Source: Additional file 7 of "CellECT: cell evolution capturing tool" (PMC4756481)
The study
The authors present software for interactive segmentation and measurement of cells in 3D microscopy time series, and test it on embryos of the ascidian Phallusia mammillata and on plant epidermis.

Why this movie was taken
It shows the unsegmented images of one test dataset, Ascidian-18, a confocal series of 18 time points with 26 slices per volume, from stage 15 to stage 21. There is a membrane channel and a nuclei channel; the paper does not state the colours, but by appearance green is membrane and red is nuclei. No treatment is mentioned. Single panel, one optical slice, one frame per time point. The time interval, scale and embryo orientation are not given.

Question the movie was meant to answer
What happens, if anything, to the embryo's outline and to the shape, size and arrangement of its cells in this slice over the series?

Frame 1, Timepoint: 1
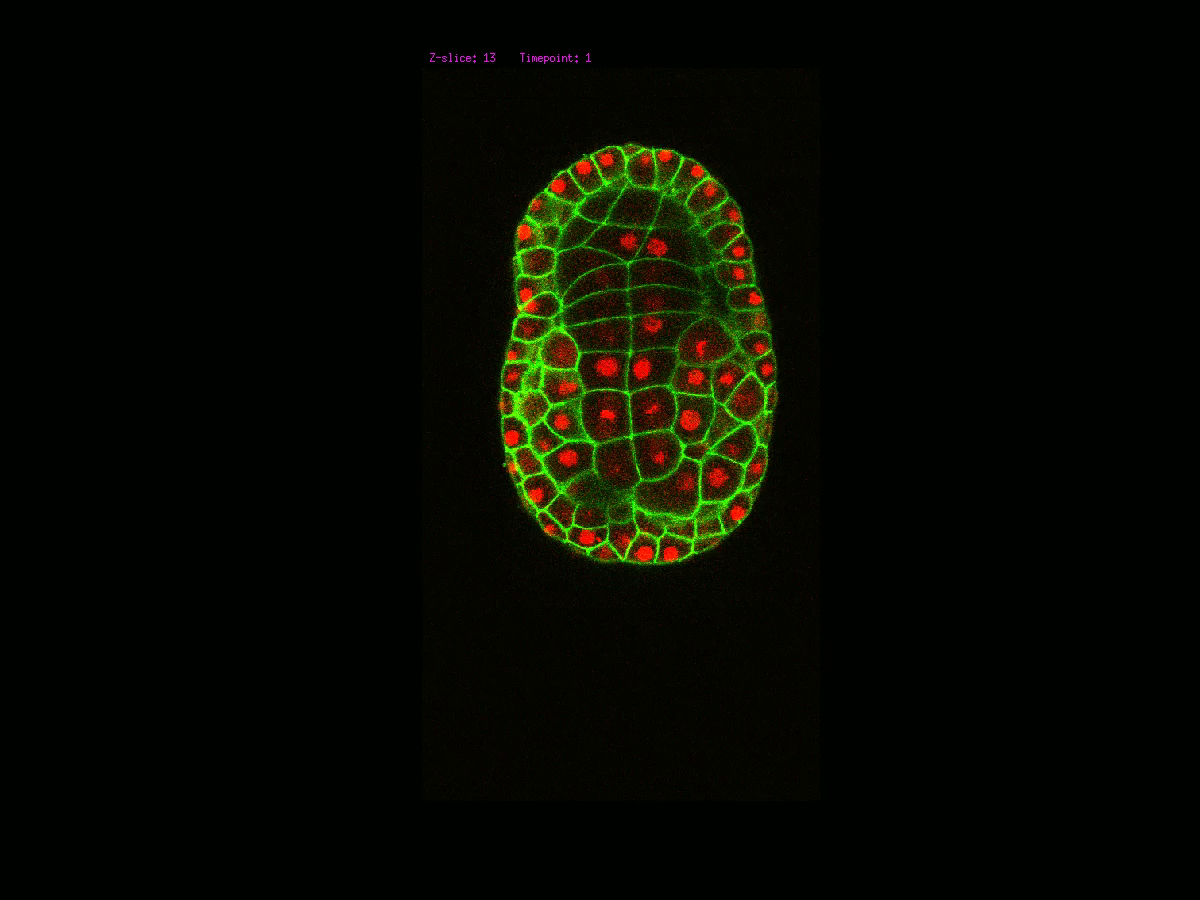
This is a *Phallusia mammillata* embryo at about stage 15, in neurulation, when a small, nearly invariant set of cells has to be reshaped into a tadpole. In ascidians generally, the epidermis encloses the endoderm, mesenchyme, notochord, muscle and neural precursors. Notochord intercalation helps drive tail extension, and cell division, shape change and rearrangement all contribute to remodelling. The series follows one untreated embryo toward the tailbud at stage 21, asking how its outline and cells change in this one plane.

At present the embryo is a compact oval with a shallow waist and no distinct tail. A single layer of small, tightly joined epidermal cells forms most of its rim, while larger blastomeres fill the interior. The membrane signal reveals a midline boundary with roughly matched cells on both sides, reflecting bilateral symmetry. In the narrower half, these cells are flattened and stretched outward from the midline; in the broader half they are bulkier and polygonal. Their fates, and which end is anterior, cannot be assigned securely yet.

Most nuclei are round and probably in interphase. A few inner cells have compact, irregular nuclear signal, and some are rounded, possibly because they are dividing. Cells lacking a bright nucleus probably have it above or below this slice.

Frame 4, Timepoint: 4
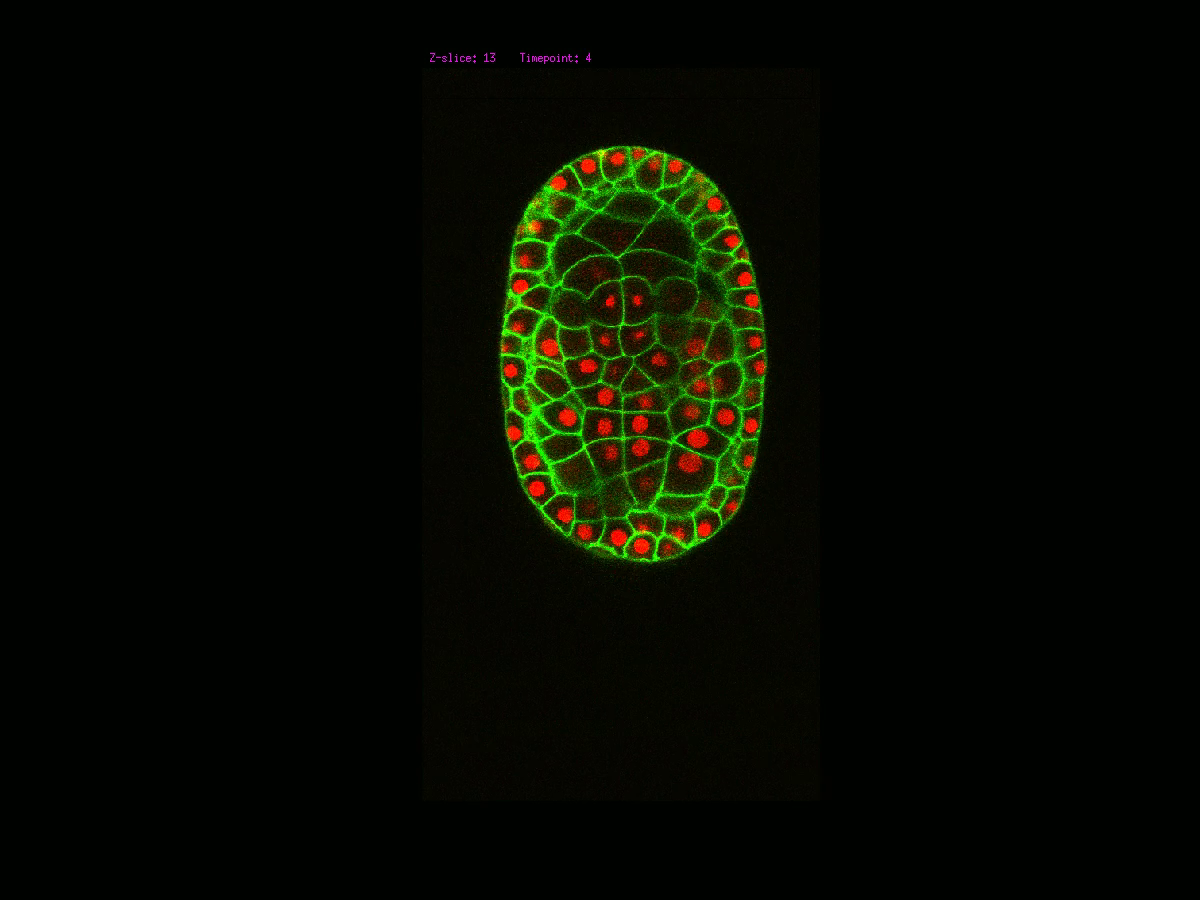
The paired midline cells are dividing in a bilaterally coordinated sequence that moves from the broader half toward the narrower half. The cells with compact chromatin near the middle of the broader half divide first, confirming the earlier suspicion of mitosis: by timepoint 2 they have become stacked rows, with four small compact nuclei facing each other across a new transverse membrane, so these spindles lay along the midline axis. Cells nearer the narrow half then follow with the other orientation. At timepoint 3 one has separating chromatin masses beside its partner's condensed chromatin, and by 4 broad cells have been replaced by side-by-side inner and outer cells, so their spindles lay across the axis. The daughters are smaller, and the newest inner pair still has compact nuclei.

The left and right partners probably share lineage-set cell-cycle timing, while spindle orientation, which differs with position along the midline, decides whether divisions add rows or columns. Some new neighbours may also have entered from adjacent planes.

The waist has smoothed and the broader half narrowed by a few percent, but the embryo has not lengthened in this plane. So far, interior volume is being partitioned into more cells, without visible tail extension. The epidermis remains a continuous single layer.

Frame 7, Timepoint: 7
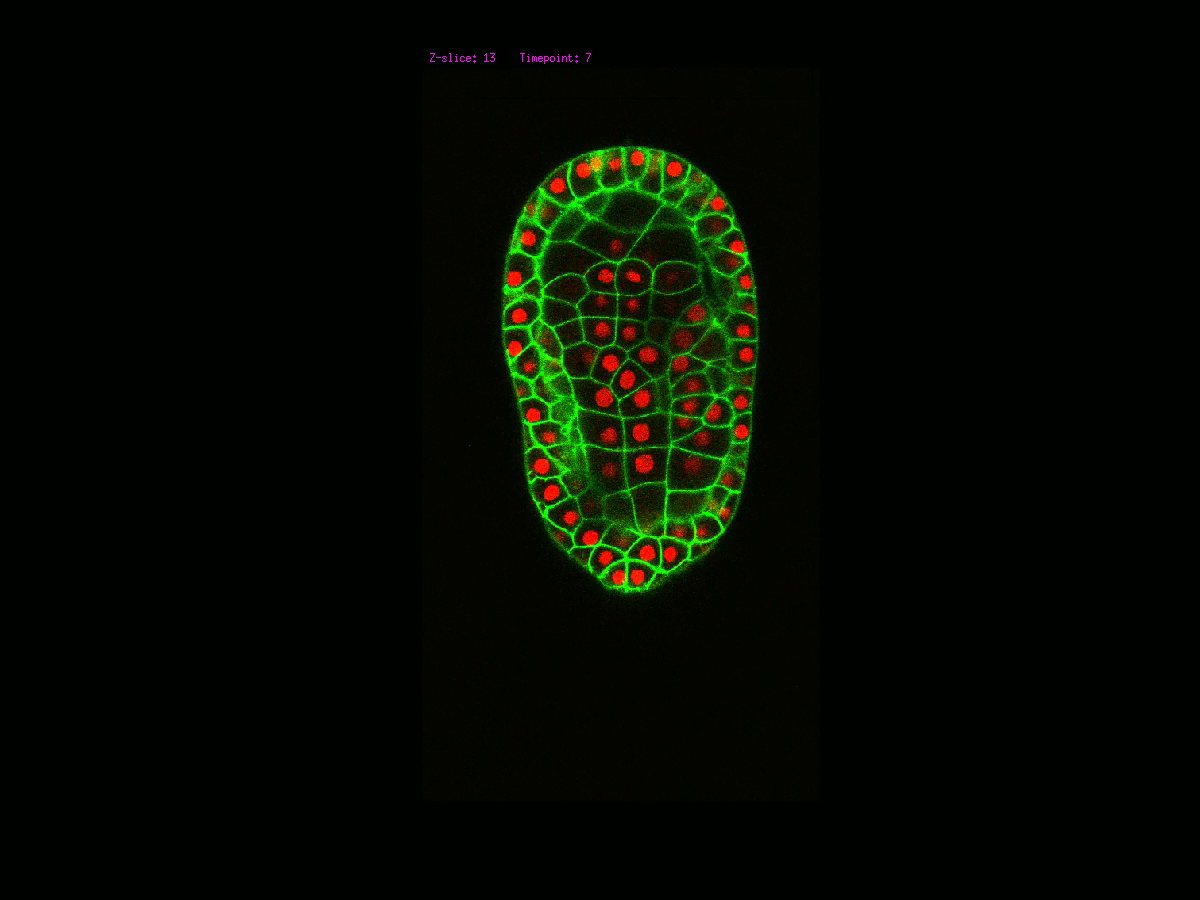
The embryo has begun to elongate, by about 7% in this plane since timepoint 4, and one end is becoming a tail bud. Where the first midline divisions occurred, the flanks draw inward and the tip extends, while the opposite end stays broad and rounded. The tapering end is therefore probably posterior. The tapering is gradual, then more obvious by timepoint 7. A pair of epidermal cells now caps the tip, probably brought in from neighbouring planes, since no division is seen there.

Near the tail, paired midline cells keep their two-column order, but their rows lie farther apart, as axial stretching or tissue tilt would produce. Farther forward, a wedge-shaped cell enlarges between the columns, making the boundary zigzag. It can be followed back to the inner daughter that one partner pushed toward the midline when it cleaved across the axis around timepoint 3. Division into a crowded midline, followed by daughter growth, therefore explains the offset without notochord-type intercalation.

Toward the broad end, the division sequence continues: one partner cleaves across the midline axis while the other then rounds with condensed chromatin and divides later. Left-right timing is thus close but not exact.

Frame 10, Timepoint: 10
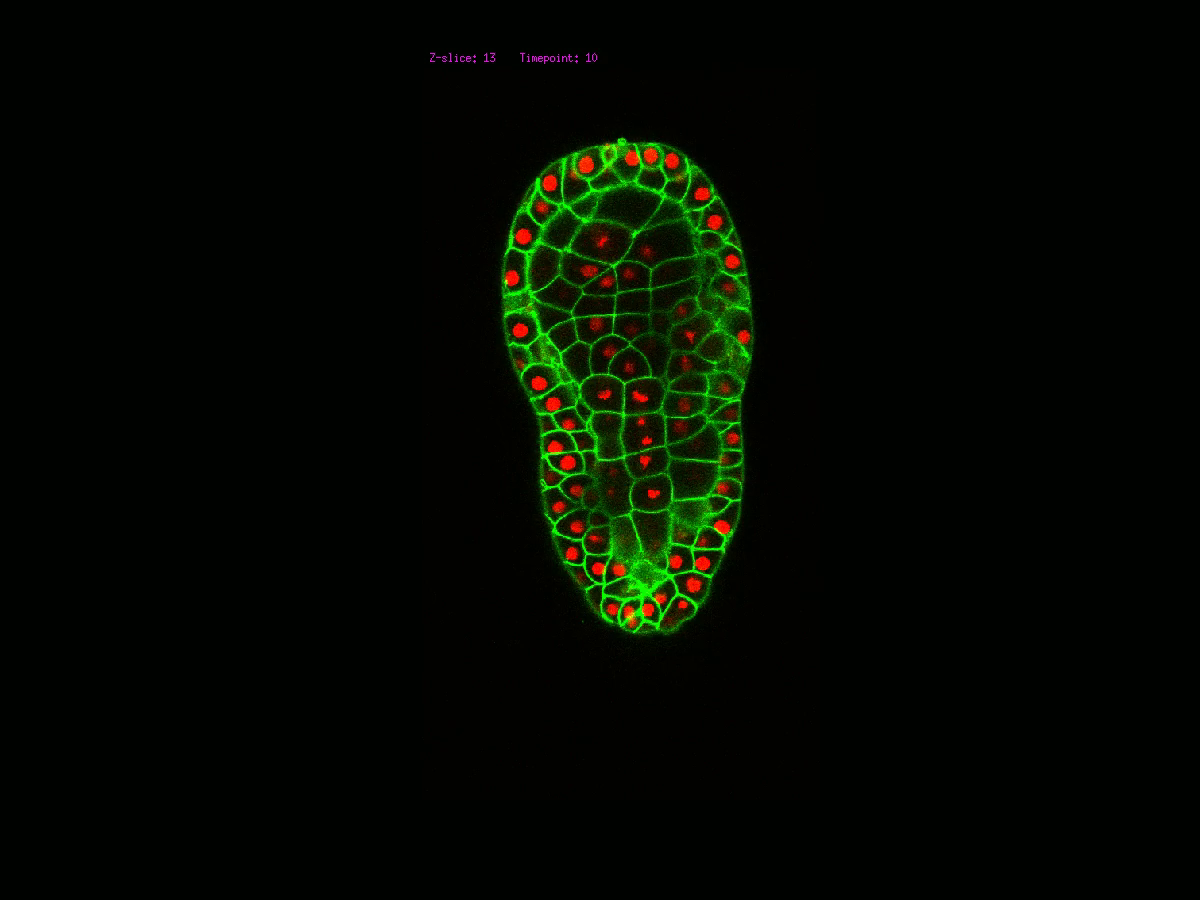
The embryo is now separating into trunk and tail: the flanks pinch into a clear waist while the tail half lengthens and the broad trunk stays rounded. Gradual extension through timepoint 9 gives way to a sharper constriction by timepoint 10.

Inside the tail, a second division wave runs toward the trunk. The rearmost large midline cell condenses its chromatin first, and its still-compact daughters are then split by a new membrane. The next cell forward has separating chromatin masses, and the pair ahead is condensed on both sides. These spindles lie along the body axis, like those of the first posterior divisions, and so add rows rather than columns. In the front of the trunk, by contrast, a large inner cell stretches across the axis with two separating chromatin masses at timepoint 9, so both orientations run at the same stage in different regions. Axial division suits an elongating tail, but division alone makes no volume; rearrangement, including out of this plane, probably drives extension.

The zigzag boundary farther forward has not resolved into a single file, which fits a division offset rather than intercalation. More small epidermal cells crowd the tip without visible mitosis there, probably arriving from adjacent planes.

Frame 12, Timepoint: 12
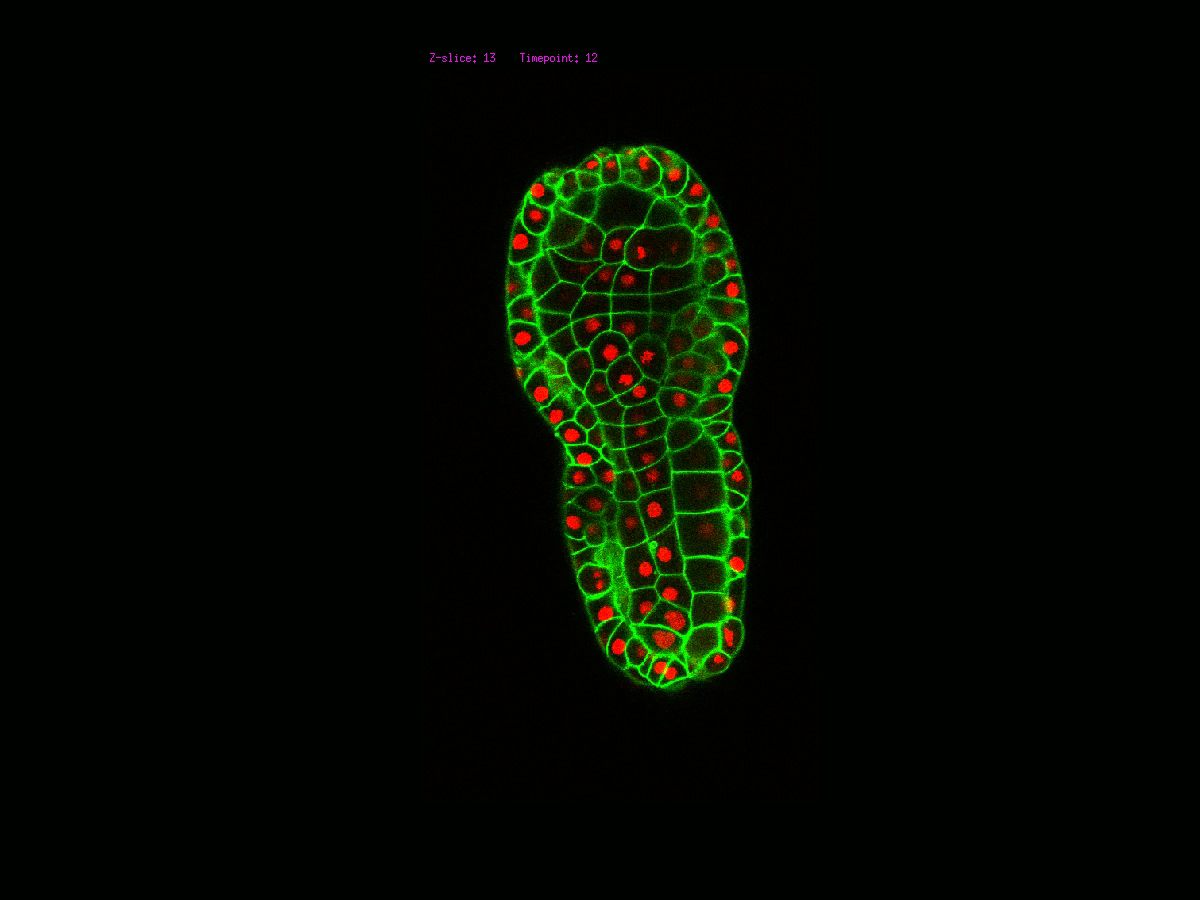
The tail is extending faster and narrowing, and the waist behind the trunk deepens on both flanks, more so on one. The tail has also begun to angle slightly sideways. Along one side, large box-shaped cells with faint nuclei form a single file beneath the epidermis, probably tail muscle. No matching file appears opposite, so the tail has probably tilted or rolled relative to this plane. Some newly visible rear cells therefore likely entered from neighbouring planes.

Division along the body axis has left short, stacked midline cells at the tail base. Mitosis continues forward: cells at the rear of the trunk now round up with condensed chromatin. In the front of the trunk, a large inner cell divides across the midline axis and its opposite partner follows one timepoint later, again closely but imperfectly matched.

A flank epidermal cell now holds two separating chromatin masses, so local division also supplies the tail covering, not only arrivals from other planes as I suggested.

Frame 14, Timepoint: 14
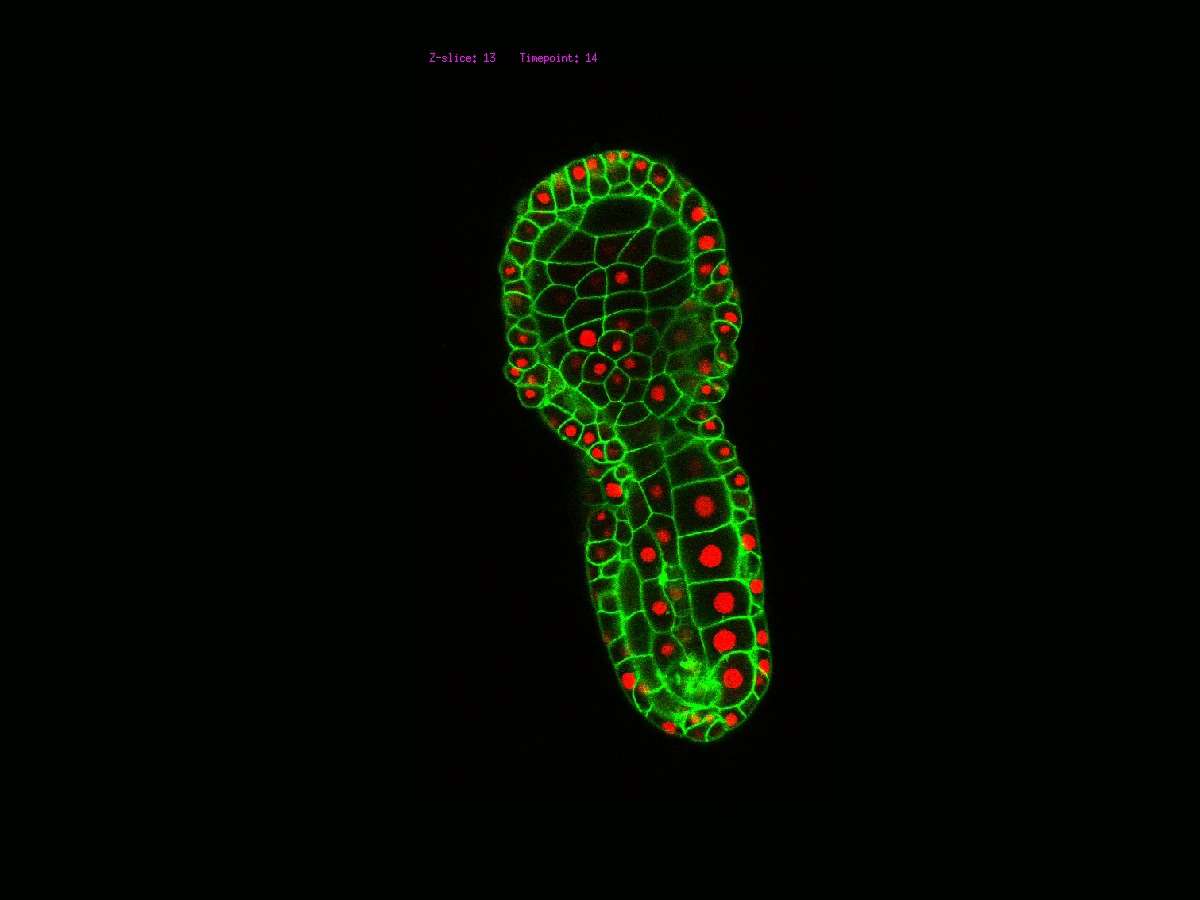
The tail is lengthening, narrowing and bending away from the trunk axis, with a sharper waist on both flanks. A second file of box-shaped, muscle-like cells has now come into the plane under the opposite tail epidermis. This file shows no nuclei, while the first has gained large, bright ones. The slice therefore probably cuts the two sides at different depths in a tilted or rolled tail.

Between the files, the midline cells that divided along the axis become staggered, and rearward they form nearly a single row of nucleated cells drawn out along the tail. They are not discs, and they continue forward into the cells at the rear of the trunk, so they are more likely endodermal strand than notochord. In Ciona the strand lies ventral to the notochord (PMC8256262). Notochord intercalation is still not demonstrated in this plane.

At the rear of the trunk, cells with condensed chromatin give way to a cluster of smaller cells with compact nuclei, so that mitotic wave has largely finished here. The epidermis now goes through its own burst of division. Cells round up and bulge from both trunk flanks and the neck, and the typical epidermal nuclear profile shrinks by about a third between timepoints 12 and 14. A tail flank cell condensed its chromatin at 13 and probably divided by 14. More covering cells would fit the growing surface.

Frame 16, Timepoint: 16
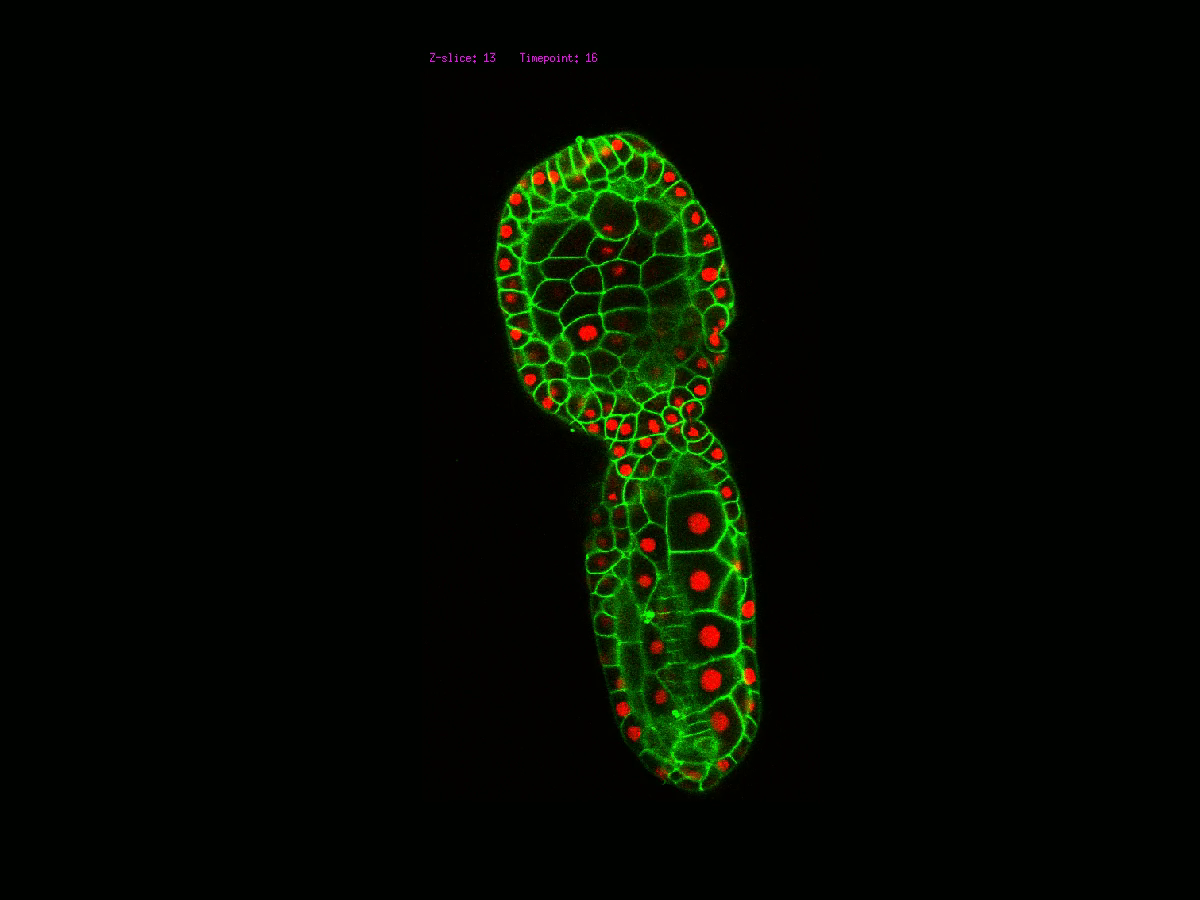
The tail keeps lengthening, and its core now gives the first good evidence for notochord intercalation. Between the row of nucleated midline cells and the large muscle-like file, closely spaced transverse membranes appear like ladder rungs at timepoint 15, and by 16 they also occur nearer the tip. In Ciona, 40 notochord precursors intercalate into a single array of disc-shaped cells (PMC2966392). This slice probably grazes the edge of such a stack, although the neighbour exchanges themselves are not seen.

The same five large muscle-like cells stay undivided with round nuclei, yet the distance from the first to the last nucleus grows by about 14% from timepoint 14 to 16. They are therefore elongating along the tail axis. In Ciona, tail muscle likewise lengthens by change of cell shape without changing neighbours (PMC1934933). Stretching by the extending notochord may contribute, but nothing here measures force.

Small nucleated cells now bridge the trunk–tail junction where deeper cells were cut before. The neck surface has probably folded into this plane as the embryo bends, rather than new cells forming there. At the trunk front, the surface cells become narrower and taller, suggesting a thickening epithelium.

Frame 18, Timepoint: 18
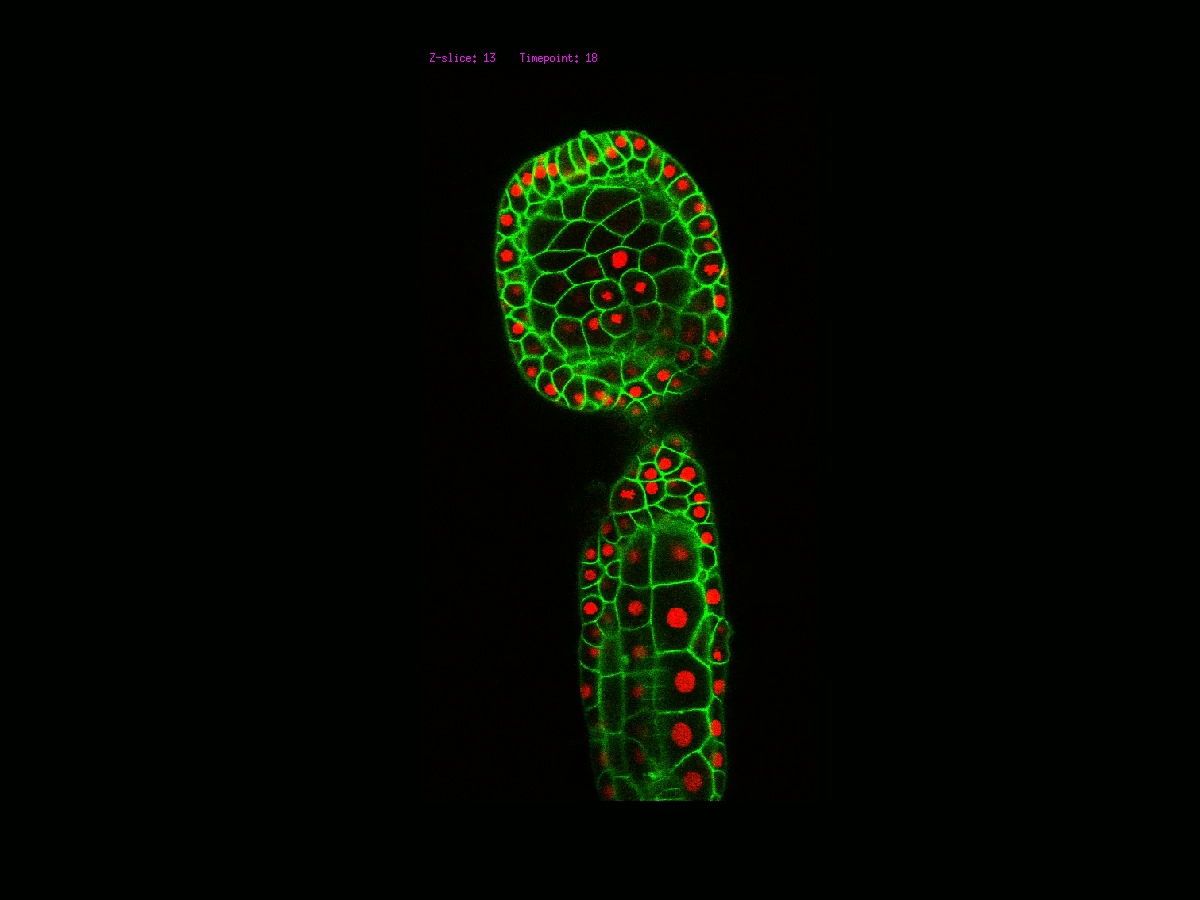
The embryo is still extending its tail, whose tip has passed out of view, while the neck curves out of this plane. At timepoint 17 small surface cells still bridge trunk and tail; by 18 only faint profiles lie between two epidermis-covered ends. The cells have not separated: optical slices a few steps to one side at this same time show a continuous, epidermis-covered neck. The concave side of the bend is probably ventral, since in Ciona the tail bends ventrally (PMC7661463).

Inside the trunk, the large cells, probably endoderm, enter another round of mitosis. One holding a large nucleus at 16 has two separating chromatin masses, lying across the axis, at 17, while neighbours have condensed chromatin. By 18 its two daughters probably lie below rounded cells still in mitosis. A neck epidermal cell also rounds up around plate-like chromatin, so the covering proliferates locally as well.

The large tail cells stay undivided, consistent with differentiating muscle. The fainter nucleated cells beside them share a straight wall with them; they lie over the notochord on the probable ventral side, so they are more likely endodermal strand than another muscle row. The rungs persist faintly farther back in this slice, and deeper slices of the same embryo resolve them as one file of thin disc cells, flanked by muscle on both sides. Notochord intercalation is therefore essentially complete along the tail in view, although the process was not watched. Tall, narrow front surface cells persist, supporting local epithelial thickening.

